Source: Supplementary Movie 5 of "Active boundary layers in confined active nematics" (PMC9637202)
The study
The authors work with a cell-free active nematic, a thin film of aligned microtubule bundles (bovine brain tubulin) driven by clusters of Drosophila kinesin-1 motors and ATP, formed where water meets silicone oil. They confine the film laterally with 3D-printed polymer grids and study how it behaves near the walls.

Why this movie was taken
It belongs to the part where the normally smooth wall is altered on purpose. Four circular pools, about 400, 200, 180 and 130 µm in diameter from left to right, each have one triangular indentation, 10 µm wide and high, at the bottom; the white triangle outside each disk marks it. 3% of the tubulin carries Alexa 647, so grey level reports microtubules: bright where filaments are dense, dark where they are sparse. Laser scanning confocal fluorescence, 10× objective, typically about 1 image per second. The printed clock runs from 0.0 to 300.0 (seconds, according to the paper's 300 s duration). Scale bar 100 µm.

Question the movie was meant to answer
Does one small indentation in the wall affect the pattern and motion of the film, and does this depend on disk size?

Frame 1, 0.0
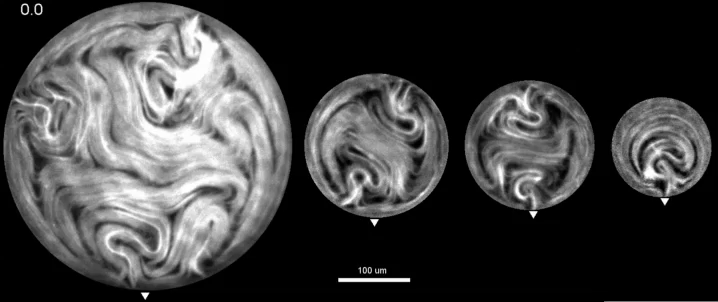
The film is a purified cytoskeletal material, with no cells. Clusters of kinesin-1 burn ATP to walk along neighbouring microtubules, sliding those of opposite polarity apart so the bundles extend. From other work, such extensile bundles repeatedly extend, buckle, fragment and re-anneal (PMC10165807), creating paired defects: comet-like +1/2 defects, which propel themselves, and −1/2 defects, which are largely passive. A smooth wall tends to align filaments along itself, and a fully aligned disk must carry a net charge of +1, at minimum two +1/2 defects; a fold rooted at the wall breaks that alignment, and this study describes wall defects as −1/2. New defects often arise where wall-aligned bundles buckle inward. The experiment asks whether one 10 µm notch biases where that happens, and whether a smaller disk feels it more.

The film is already active and strongly bent. In the 400 µm disk, folds rise from several wall sites, some far from the notch, and filament-poor voids sit at sharp bends, probably defect cores; the saturated mass at upper right, at a fold root, is probably crowded, folded film. The 200 and 180 µm disks each hold two roughly opposing folds, and in the 180 µm disk one is rooted at the notch. In the 130 µm disk, nested arches surround a single fold above the notch. This suggests notch-linked buckling in the smaller disks, but one frame cannot show flow or recurrence.

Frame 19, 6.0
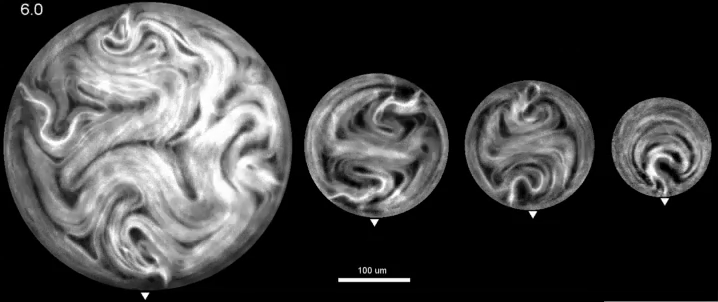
Motor-driven extension reshapes every film within 6 s, but wall folds stay anchored at the notch only in the smallest disk. In the 130 µm disk the stem splits, curls and re-forms, yet its root stays at the notch under the nested arches; the notch probably holds the buckling site there. In the 180 µm disk the root slips to one side of the notch. In the 200 µm disk both opposing roots slide clockwise along the wall, consistent with two +1/2 defects circulating.

In the 400 µm disk, bundles near the notch fold into a new arch as the two earlier bottom folds collapse together, but buckling also persists at the left, top and right walls. A filament-poor tip, probably a +1/2 core, advances from the interior tens of µm toward the lower right. The dense upper-right mass unfolds and stretches into a flowing band, as crowded film would. Six seconds cannot establish recurrence.

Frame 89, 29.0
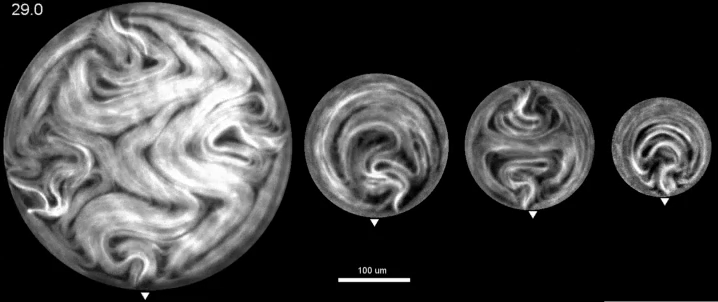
Extension and buckling continue in every film, but one wall fold now keeps returning to the notch in all four disks, which weakens my earlier view that only the smallest disk was anchored.

In the 200 µm disk, the lower fold is replaced rather than moved back. Its stem lies down along the wall and buckles again from about 7 s; a second root appears just clockwise of the notch by 8.5 s, reaches the notch by about 10 s, and the displaced root collapses into it by 12 s. The new root stays near the notch, against the clockwise drift I took for circulation, while its partner slides clockwise along the right wall. By 29 s the two have become one root just beside the notch, under nested arches like those in the 130 µm disk. Flow probably swept the free fold into the held one.

In the 180 µm disk, the lower root also returns, but an opposing fold persists at the top. The 130 µm stem stays put while its cap recurls.

In the 400 µm disk, a bottom fold stays near the notch. The left-wall fold climbs clockwise and merges into the top fold by about 17 s, a new one buckles lower on the left wall, and two right-wall folds merge by about 24 s. The top fold persists without a notch, so persistence alone does not prove pinning.

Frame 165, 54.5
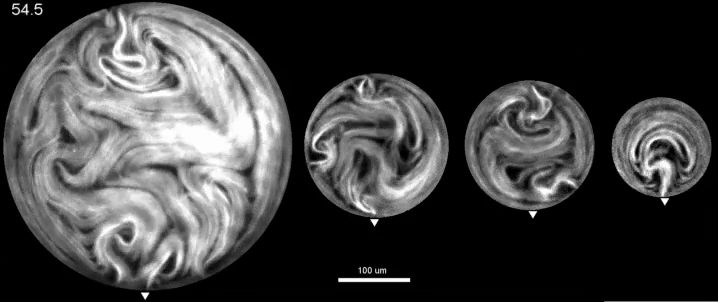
Ongoing extension now pulls some folds off the notch, so it looks less like a clamp than a favoured but leaky buckling site.

In the 200 µm disk, the single-fold state breaks within about 4 s, when wall-aligned bundles buckle at the upper left, then at the upper right. The notch fold slides clockwise toward the left-wall fold, probably merging with it, and by 50.5 s a fresh small fold rises at the vacated notch: the clearest sign yet of repeated nucleation there. My earlier "held" root was therefore only transiently held.

In the 180 µm disk, the root wanders around the notch until about 42 s, then slips counterclockwise to the lower right, with no clear replacement yet. The 130 µm stem stays rooted while its cap curls and straightens.

In the 400 µm disk, side-wall folds drift down both flanks as new small curls form at the notch, leaving folds mainly at bottom and top. The notch-free top fold still argues against crediting the notch alone.

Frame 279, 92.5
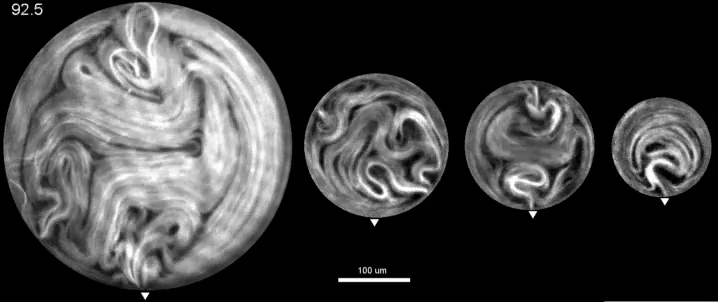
Wall buckling keeps supplying folds at the notch while extension carries others away, which strengthens the favoured-but-leaky reading.

The 180 µm disk gives the clearest cycle. The displaced root climbs counterclockwise up the right wall and reaches the top fold by about 78 s. Bundles buckle afresh at the notch by 61 s; that fold also slides counterclockwise, to the lower right wall, and another roots at the notch by about 73 s. This one stays, and the strayed fold seems to collapse back into it by about 86 s, so the missing replacement has appeared. The top root hardly moves while the lower one wanders.

In the 200 µm disk, folds gather at the lower left wall. Their shared root slides counterclockwise to the notch by 79 s, pauses there for several seconds, then moves on to the lower right, where a fold descending the right wall meets it near 92 s. Here the notch delays a passing fold rather than making one. The 130 µm stem forks and curls yet stays rooted within a few micrometres of the notch.

In the 400 µm disk, folds from both flanks collapse onto the notch region by 60 s and a right-wall fold joins it by about 90 s, so folds gather there as well as form. The top fold I called persistent drifts down the left flank; a separate buckle starts at the top near 86.5 s. The notch biases buckling without monopolising it.

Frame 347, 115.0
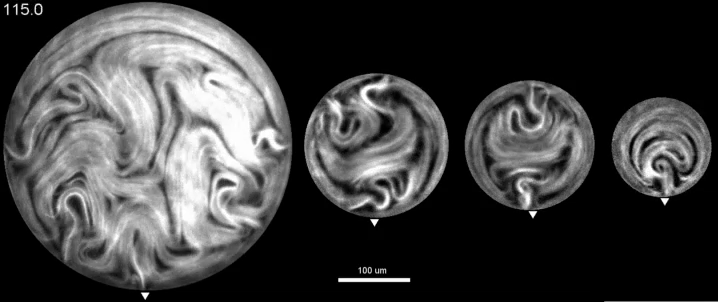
Motor-driven extension sweeps the 400 µm film's notch clear and then buckles it afresh, a full replacement cycle like the one seen in the 180 µm disk. The old notch fold, joined by one from the left wall, slides clockwise to the lower left wall by 104 s, leaving bundles near the notch largely wall-aligned until about 108 s. A small fold emerges there by 112 s and lengthens inward by 115 s. Meanwhile the right wall buckles by 102 s and again higher up by about 110 s, so this large film nucleates folds without a notch too; the top folds slide counterclockwise down to the left wall.

In the 200 µm disk, a new notch fold appears by 96 s and stays close by, while the upper-right fold slides counterclockwise along the top toward the upper-left one. The 180 µm film keeps two opposing folds throughout. Elastic repulsion between like-charged defects, known from related films (PMC5121334), may favour that spacing. However, the top root kept its place earlier while the lower one climbed the right wall, so the notch does not simply set the axis; something else, perhaps an unseen flaw in the wall, may hold the top. The 130 µm stem stays rooted as its cap coils.

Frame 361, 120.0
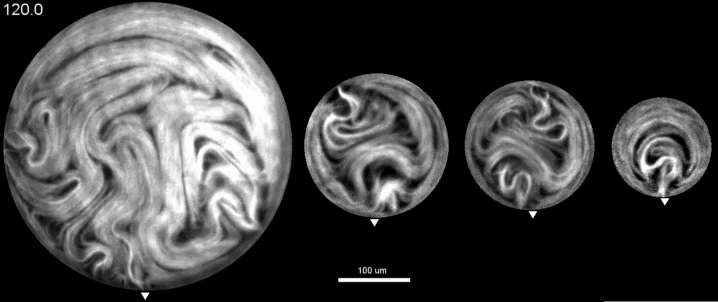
Crowded wall bundles buckle at the notch again in the 200 µm disk, giving its fastest replacement yet. The notch fold leans clockwise and flattens until bundles there run mostly along the wall at 118.5–119 s. By 120 s a dense, compact buckle stands just beside the notch, suggesting that extension loads the layer and bending instability releases it within about a second. Meanwhile the two upper folds merge into a single upper-left root, so the film again holds two roughly opposing folds.

In the 180 µm disk, the opposing caps curl in the same rotational sense and tilt the bundles between them, while the lower root slips slightly clockwise of the notch. The 130 µm stem stays rooted as its coil opens into an arch.

In the 400 µm disk, the notch fold persists, but the right-wall buckle grows and sweeps down that flank, while a left-wall buckle descends and another forms above it. Independent wall nucleation therefore still competes with the notch.

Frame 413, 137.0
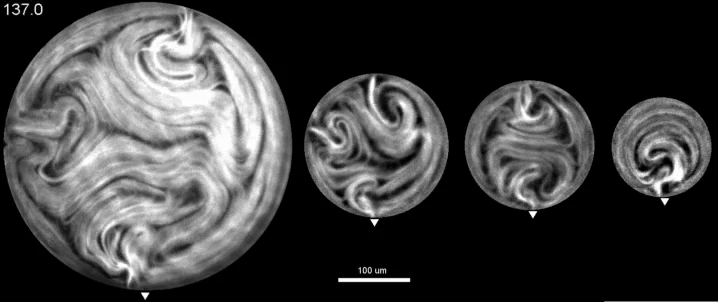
Extension drives another replacement cycle in the 200 µm disk. The notch fold slides clockwise up the lower-left wall while the upper-left fold descends, and by 134.5 s the two appear to share one left-wall root. The wall layer has meanwhile buckled without a notch at the upper right by 131 s, within about 10° of where it also buckled near 38, 66 and 94 s, then afresh at the notch by 134.5 s. Three folds now coexist, separated by a three-cornered, filament-poor void at 134.5 s whose shape suggests a −1/2 defect; since fold roots may themselves carry −1/2 at the wall, the number of folds alone does not fix the charge inside. One notch does not organise this film: a second, unmarked site nucleates folds repeatedly.

The 180 µm film twists, then returns to two opposing folds, its lower root slipping clockwise and coming back. The 130 µm root stays near the notch as crowded bundles pile up beside it.

In the 400 µm disk, the right-wall fold sweeps down to the bottom, where several folds gather into one root just clockwise of the notch. New buckles at the upper left and upper right become the left and top folds, so notch-free nucleation remains strong.

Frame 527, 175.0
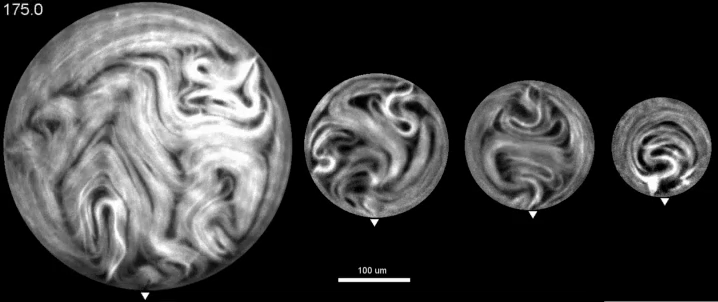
Kinesin-driven extension keeps all four films cycling, but how strongly the notch dictates where buckling occurs still differs between disks. The 180 µm film is the most ordered: two opposing folds persist, one staying near the notch. The bundles between them bow toward the notch at 144 and 156 s and tilt by 169 s, then level again, as if the caps' pushes alternately lose and regain balance.

In the 130 µm disk, the stem stays rooted through 169 s while its cap curls. By 175 s its dense root sits slightly clockwise of the notch, with another crowded patch counterclockwise, so even here the hold is imperfect.

In the 200 µm disk, small folds return near the notch but are swept clockwise, and the dominant pair settles at the left and upper-right walls.

In the 400 µm film, a left-wall fold slides down one flank and a fresh right-wall buckle down the other, crowding the bottom by 156 s and gathering near the notch by about 160 s. The gathered root then moves counterclockwise to the lower right by 166 s, leaving only small folds at the notch. A new buckle on the lower left wall, visible by 166 s, slides toward the notch and flanks it at 175 s. The top fold meanwhile gives way to a crowded upper-right cluster.

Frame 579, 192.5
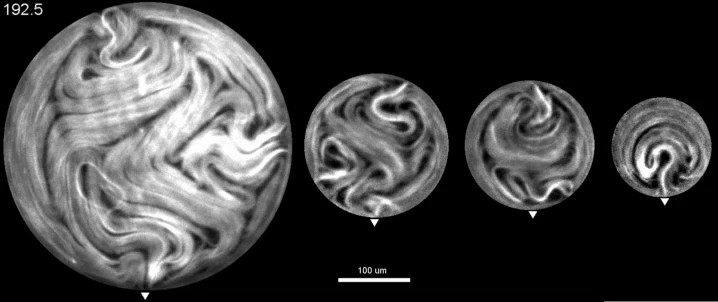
Extension keeps feeding wall buckles, and the notch in the 400 µm disk again acts as a collecting point as well as a source. Folds rise from it by 178.5–181 s, while a left-wall fold slides counterclockwise down the flank, reaches the notch's side by 189 s and seems to have merged into one root there by 192.5 s. Notch-free buckling continues, with a new fold near the top from about 186.5 s and the crowded upper-right cluster drifting down to the right wall.

In the 130 µm disk, flanking dense patches give way to one stem at the notch by 181 s. It crowds at 184 s, then re-forms with a hooked cap, so the small film restores its anchor quickly. In the 180 µm disk, the lower root holds until about 184 s, then slips counterclockwise by 189 s, so the order I credited there was temporary. The 200 µm notch stays mostly wall-aligned until a small fold appears by 192.5 s, between persistent lower-left and upper-right folds.

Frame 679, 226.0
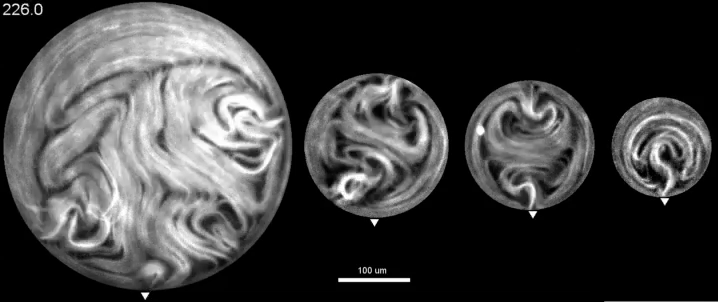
Kinesin-driven extension empties the 400 µm film's notch and then reloads it, so the notch does not keep what it gathers. Bottom folds shift counterclockwise to the lower right wall by 204–209 s while top folds drift clockwise, crowding folds onto the right side. The long wall-aligned layer left behind then buckles at the lower left, without a notch, by 220 s, as a small fold also reappears near the notch and becomes compact by 226 s.

The 180 µm film regains its order: the slipped lower fold is back near the notch by 204 s and still opposes the top fold at 226 s. A dense particle is carried from near the centre to the left wall between 209 and 226 s, at roughly 3 µm/s, consistent with opposing caps pushing inward and material escaping sideways.

In the 200 µm disk, a fold occupies the notch at 209–214.5 s, crowds, then lies clockwise of it as a tight curl. The 130 µm root crowds around 204–209 s but stays near the notch.

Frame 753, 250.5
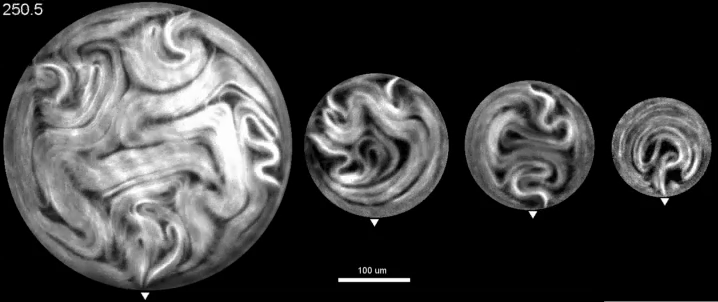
Extension crowds several wall folds together in the 400 µm film, and they converge on the notch: folds spread along the bottom wall at 234.5 s share a root there by 238.5 s, which stays close to it until 250.5 s while its arms splay, twist and reopen. Gathering at the notch is thus recurrent. The long wall-aligned layer buckles without a notch at the upper left by 238.5 s and at the top by 246.5 s. Together with the right-wall folds, these divide the film into lobes separated by three-cornered, filament-poor junctions, probably −1/2 defects between the +1/2 caps.

In the 200 µm disk, a fresh buckle starts at the notch by 238.5 s but is swept clockwise to the lower-left wall by 246.5 s, leaving the notch wall-aligned, so nucleation succeeds but retention fails. The 180 µm film keeps two opposing folds, its lower root slipping slightly counterclockwise after 242.5 s. The 130 µm stem stays rooted while its cap coils and forks.

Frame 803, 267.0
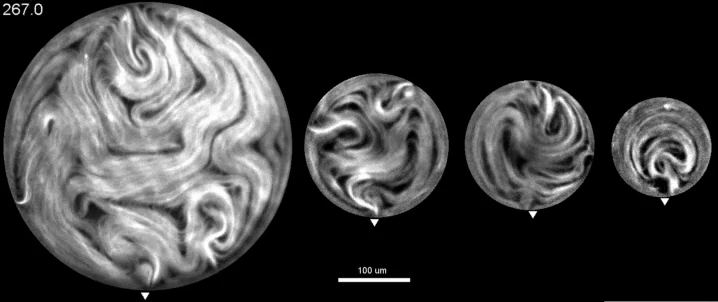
Kinesin-driven extension strips the gathered fold from the 400 µm film's notch almost at once: its root slides counterclockwise about 100 µm by 256 s and crowds with right-wall folds at the lower right by 261 s. The layer left at the notch lies along the wall, then buckles there by 264.5 s. It also buckles without a notch on the left wall, while the upper-left fold climbs clockwise and seems to join the top fold by 267 s.

In the 200 µm disk, a fold starts at the notch by 256 s and keeps its root near it through 267 s, so my "retention fails" was too strong. The upper folds gather into one upper-left root by 256 s, which then slides counterclockwise to the left wall, and another buckle appears at the upper right by 264.5 s.

The 180 µm lower fold instead drifts counterclockwise up the right wall, with no clear replacement; its two folds no longer oppose each other, and the bundles bend into a swirl. The 130 µm stem stays rooted near its notch while the cap coils, still the steadiest hold.

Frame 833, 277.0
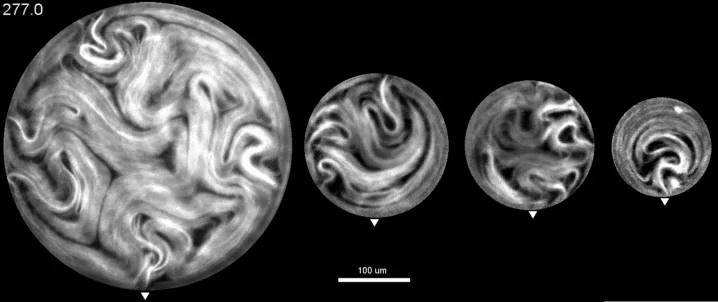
Motor-driven extension keeps the new fold of the 400 µm film rooted at or close to the notch for the whole 10 s, while it lengthens, crowds by 272 s and curls. The lower-right fold loses its separate root by about 274 s and probably merges into it. Independent buckling continues: left- and right-wall folds grow, and the top fold slides counterclockwise. Their competing pushes break long parallel interior bundles into lobes meeting at three-cornered, filament-poor junctions, probably −1/2 defects.

In the 200 µm disk, the notch fold is swept clockwise to the lower-left wall by 276 s, leaving the notch wall-aligned, so the retention I noted was brief.

The 180 µm film supplies the replacement missing at 267 s: a small buckle appears close to the notch by 269 s but drifts counterclockwise, and another starts near the notch by 274 s. Its older folds crowd on the right wall, so nucleation recovers before two-fold order does.

The 130 µm stem stays rooted near the notch while its cap curls.

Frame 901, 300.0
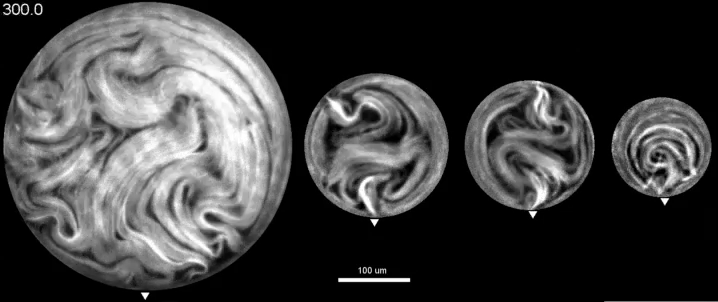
Extension along the wall feeds bundles into the notch of the 130 µm disk: a dense particle rides the wall layer clockwise from the upper right to the lower right, toward the notch, speeding up from about 3.6 to 5.6 µm/s as it approaches. The layer carrying it must therefore be lengthening on the way, as extensile bundles should, and where such inflow meets the root it probably crowds the layer and renews the buckle. The stem stays rooted through 296 s while its cap winds into a spiral, but by 300 s its base is short and forked.

The 180 µm film regains two-fold order, with roots at the notch and opposite it from about 288 s. In the 200 µm disk, the wall layer crowds near the notch at 281 s and buckles, but that fold slips clockwise. Another forms by 292 s and sits at the notch at 300 s.

In the 400 µm disk, the notch fold holds until 292 s, then slides counterclockwise into crowded lower-right folds. Over the movie, the notch biases buckling in every disk, but its hold is clearly steadiest only in the smallest.

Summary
Kinesin-1 clusters slide microtubules apart, so bundles extend, crowd along the wall and buckle inward as folds, whose curled caps probably carry +1/2 defects. All four films keep cycling: a fold arises, extension sweeps its root along the wall or merges it with another, and the remaining wall-aligned layer buckles again.

The 130 µm film mostly keeps one stem near its notch under nested arches, while the cap coils and forks; the base crowds or shifts at 137 and 175 s and is short and forked at 300 s. The 180 µm film usually holds two opposing folds (0, 92.5, 137, 250.5 s), loses that order around 267 s and regains it from about 288 s; its top root hardly moves even when the notch root strays. The 200 µm film repeatedly buckles near its notch (10, 50.5, 120, 134.5, 256, 292 s), but many of these folds slip clockwise. The 400 µm film gathers folds near its notch again and again (60, 90, about 160, 192.5, 238.5 s), loses them within seconds to tens of seconds and rebuckles there (112, 264.5 s), while buckling elsewhere throughout.

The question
Partly answered. One notch does bias the film in every disk: a root lies within 20 µm of it for about 61, 57, 75 and 99% of the time in the 400, 200, 180 and 130 µm disks, against a median of 14, 20, 8 and 3% for other wall sites. Folds also return after the notch has been cleared (112 s at 400 µm, 61 s at 180 µm, 134.5 s at 200 µm). Size appears to matter for the pattern: one notch-rooted fold at 130 µm, a notch fold with an opposite partner at 180 µm, a notch fold often displaced at 200 µm, and competing notch-free folds throughout at 400 µm. However, there is one disk per size and no smooth control of matched size. In the study's smooth circular pool (Supplementary Movie 2, size not given), a single fold also forms; its root moves less than about 10° in the first 200 s, then slides about 105° in the next 285 s. Confinement alone can therefore give one fold and hold it for minutes, so the steadiness at 130 µm is not proof of pinning. Flow speed across the films was not measured.

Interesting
First, folds move along the wall and share roots, so the notch collects as well as nucleates (400 µm, 60, 189–192.5 and 234.5–238.5 s). I am fairly sure of the merging, less sure that the notch attracts folds, since flow toward any root would do the same. In the 130 µm disk a particle in the wall layer speeds up from about 3.6 to 5.6 µm/s as it nears the notch, so the layer lengthens on the way and probably crowds at the root; one particle gives low confidence. Velocimetry with tracer beads in notched and smooth disks, while varying ATP, would test whether faster inflow shortens the interval between buckles.

Second, displaced notch folds mostly slip clockwise in the 200 µm film but mostly counterclockwise in the 180 µm film. This could reflect lasting circulation in each disk, a slightly asymmetric notch, or chance; confidence is low. Replicate disks and mirrored notches would separate these.

Third, unmarked sites rival the notch in the two middle disks. The 180 µm top keeps a root within 20 µm of one spot about 79% of the time, and the 200 µm upper right buckles within about 10° of one spot at 38, 66, 94, 130, 155 and 263 s. I am sure of the recurrence, not the cause: distance from the notch fold may set these sites, or the printed wall may have small unseen flaws. Rotating the notch relative to the printed wall would tell them apart.

